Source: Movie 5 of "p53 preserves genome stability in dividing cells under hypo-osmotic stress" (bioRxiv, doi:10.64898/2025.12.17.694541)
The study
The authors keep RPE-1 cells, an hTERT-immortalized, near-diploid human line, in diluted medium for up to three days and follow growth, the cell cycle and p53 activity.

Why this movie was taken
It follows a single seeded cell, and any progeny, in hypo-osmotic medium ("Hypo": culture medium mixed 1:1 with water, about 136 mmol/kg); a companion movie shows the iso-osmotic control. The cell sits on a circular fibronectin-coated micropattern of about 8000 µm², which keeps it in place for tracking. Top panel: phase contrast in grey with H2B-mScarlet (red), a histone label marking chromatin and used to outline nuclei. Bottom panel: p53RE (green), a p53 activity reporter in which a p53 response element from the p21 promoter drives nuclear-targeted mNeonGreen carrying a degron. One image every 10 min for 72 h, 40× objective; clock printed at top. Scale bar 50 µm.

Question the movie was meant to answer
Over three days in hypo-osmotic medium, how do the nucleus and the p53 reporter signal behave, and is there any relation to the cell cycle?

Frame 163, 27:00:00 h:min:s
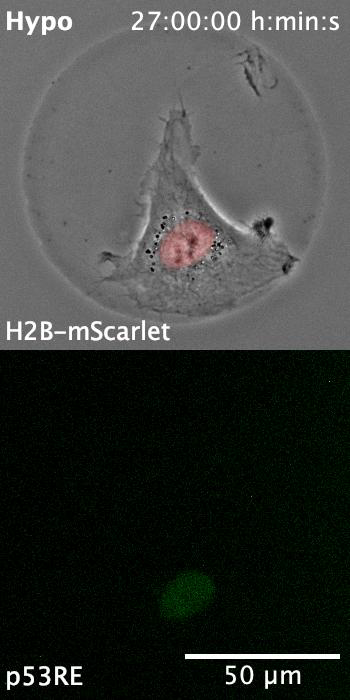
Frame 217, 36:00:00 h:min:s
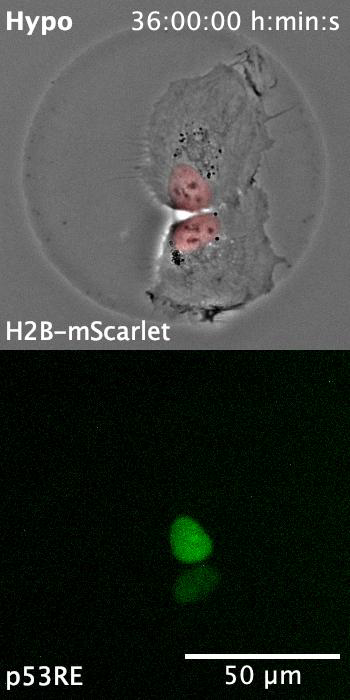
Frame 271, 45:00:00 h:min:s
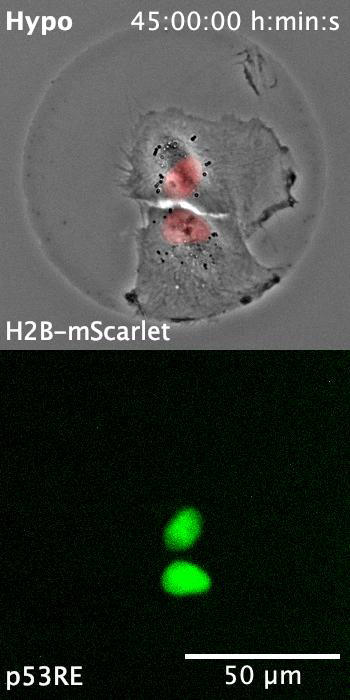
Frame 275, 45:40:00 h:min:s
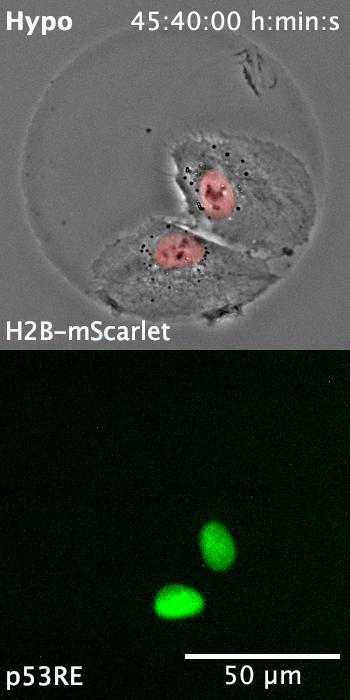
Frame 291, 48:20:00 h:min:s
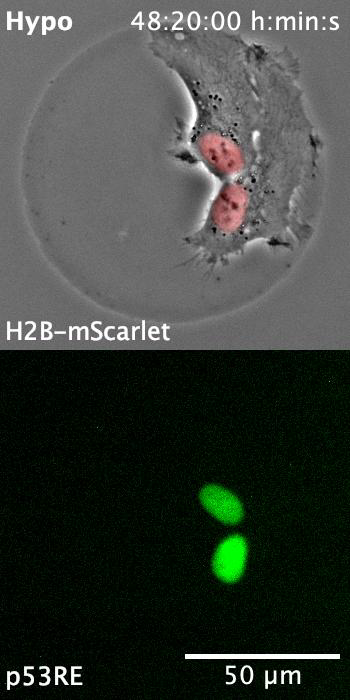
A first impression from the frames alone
P53 activation appears only after passage through mitosis, not with time in diluted medium. Frames: the mother spends over 28 h in diluted medium with dim p53RE whose small steps follow the background. After one division both daughters raise p53RE several-fold, the first from about 32:20 and the second from about 35 to 36.5 h. Inference: dilution alone is slow or insufficient, and mitotic exit, or rebuilding a nucleus in diluted medium, may convert a tolerated stress into a p53 response. A slow timer reaching threshold near 32 h would look the same in one lineage.

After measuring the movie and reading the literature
P53 reporter rises strongly only after division
One cell in diluted medium showed only a weak drift of its p53 reporter for 28 hours, then both its daughters brightened four- to six-fold at different times after division, which the source paper already reports using this same cell, 134 daughters and 60 non-dividing cells.

The causal test is missing: nobody, in the passages read, held cells in G2 in diluted medium, so a link between division and p53 activation is correlation. The pattern itself is real. Over 28.5 h the mother stays dim and mostly tracks illumination (r = 0.91), with a 1.56-fold drift at matched background; a non-dividing cell drifts 1.40-fold. Both of two daughters then rise strongly: one doubles by 34.7 h and peaks at 6.1-fold (partly saturated), the other doubles by 39.7 h and peaks at 4.0-fold.

Controls agree with limits. The strong rise is absent in one of one non-dividing Hypo cell over 72 h and in both first Iso daughters. It is present in both importazole daughters. Measurements against a simple mitosis switch: CB-6644 raises the reporter about threefold before division, the importazole mother drifts about 2.5-fold (both), crowded Iso nuclei brighten after 56 h, the paper's post-mitotic curve stays flat until about 15 h in medium, and its bulk reporter is significantly raised only at 72 h. Division plus time in medium remains possible.

None of this is new. The abstract says activation is post-mitotic, Figure 5E-G shows this lineage and 134 daughters, and Supplementary Figure 6B separates mitotic from non-mitotic cells by time in medium, close to the check the first reader proposed.

Two details are left, each from one lineage. The sisters differ 3.4-fold in reporter at 2% different projected area, which the nuclear-size model does not predict by itself; however area tracks volume weakly in Hypo (r = 0.46), and sister differences in p21 fate are known in RPE1. And this mitosis took about 80-100 min from breakdown to anaphase, against a Hypo mean of 38 min, whereas the paper sets aside the mitotic stopwatch because delays are 10-20 min and the threshold is 90 min. The example cell is borderline for that pathway. It was the only long one of four mitoses I timed, and importazole daughters activate after 30-40 min, so this is a caveat about the example, not evidence against the population result. DNA damage is not favoured: gamma-H2AX foci are fewer in Hypo.

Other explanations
1. Slow timer alone, threshold near 32 h: the one non-dividing cell passes 32 h without strong activation. About 5%. Division plus a minimum time in medium: not excluded, about 35%.
2. Illumination or display artefact: explains most of the mother's steps, not the sisters diverging in one field. Under 1%.
3. Mitotic stopwatch in this lineage: breakdown to anaphase about 80-100 min at 10-min sampling; Hypo mean 38 min (Fig 1D). On micropatterns the whole first mitosis averages about 1.1 h in Hypo and 0.95 h in Iso (Fig 2F). Only 1 of 4 mitoses timed here was long: Iso and CB about 10-30 min, importazole 30-40 min. Against: importazole daughters activate after a short mitosis; sister asymmetry is not an obvious stopwatch prediction (inference). No 53BP1/USP28 test. About 25% as a contributor here.
4. DNA damage or missegregation in one daughter: Hypo error rate about 30%, but gamma-H2AX foci are fewer in Hypo (Fig S5A). No micronucleus seen at this resolution. About 20%.
5. Projected nuclear area alone: equal-area sisters differ 3.4x, and the non-dividing nucleus (about 1320-1380 px at 30-42 h) is only modestly larger than the daughters. But area predicts volume weakly in Hypo (r = 0.46, Fig S5B), so volume is untested.
6. Mitosis needed for any reporter rise: contradicted under CB-6644; crowded Iso nuclei also brighten after about 56 h.

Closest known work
Nearest: the source preprint, 10.64898/2025.12.17.694541 (opened): same finding, same cell. Nothing in the main claim is left as new.
PMC4946878 (passages opened): RPE1 mitoses of about 100 min after centrosome loss give p53/p21 G1 arrest through 53BP1/USP28; same post-mitotic timing, different stress.
PMC11466822 (passages opened): stopwatch review; arrest scales with mitotic delay.
PMC5364389 (passages opened): unstressed RPE1 sisters have correlated p21 (R = 0.81), yet 9 of 64 divisions give one arrested and one cycling daughter. Sister differences are therefore known in kind.
PMC12550545, PMC10702821, PMC12316910: search results only.

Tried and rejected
Fixed red threshold missed early frames and merged touching nuclei; replaced by adaptive threshold and watershed. Dividing by background was rejected as a lamp correction (slope 0.66-0.72; spikes after 51 h); the non-dividing cell was used as reference, which also removes any drift shared by both cells. Its area trace drops out before 28 h (including 906 px at 6 h), so early area was not used. Importazole and CB pre-mitotic rises (7.9 to 19.4 and 17.7 to 51.2 at similar backgrounds) have no lamp reference and are approximate. Importazole segmentation sometimes splits a nucleus or loses area, so only its intensities are used. A check's red channel mixes phase and H2B; timing rests on cell shape and chromatin area. Simple timer and lamp artefact rejected.

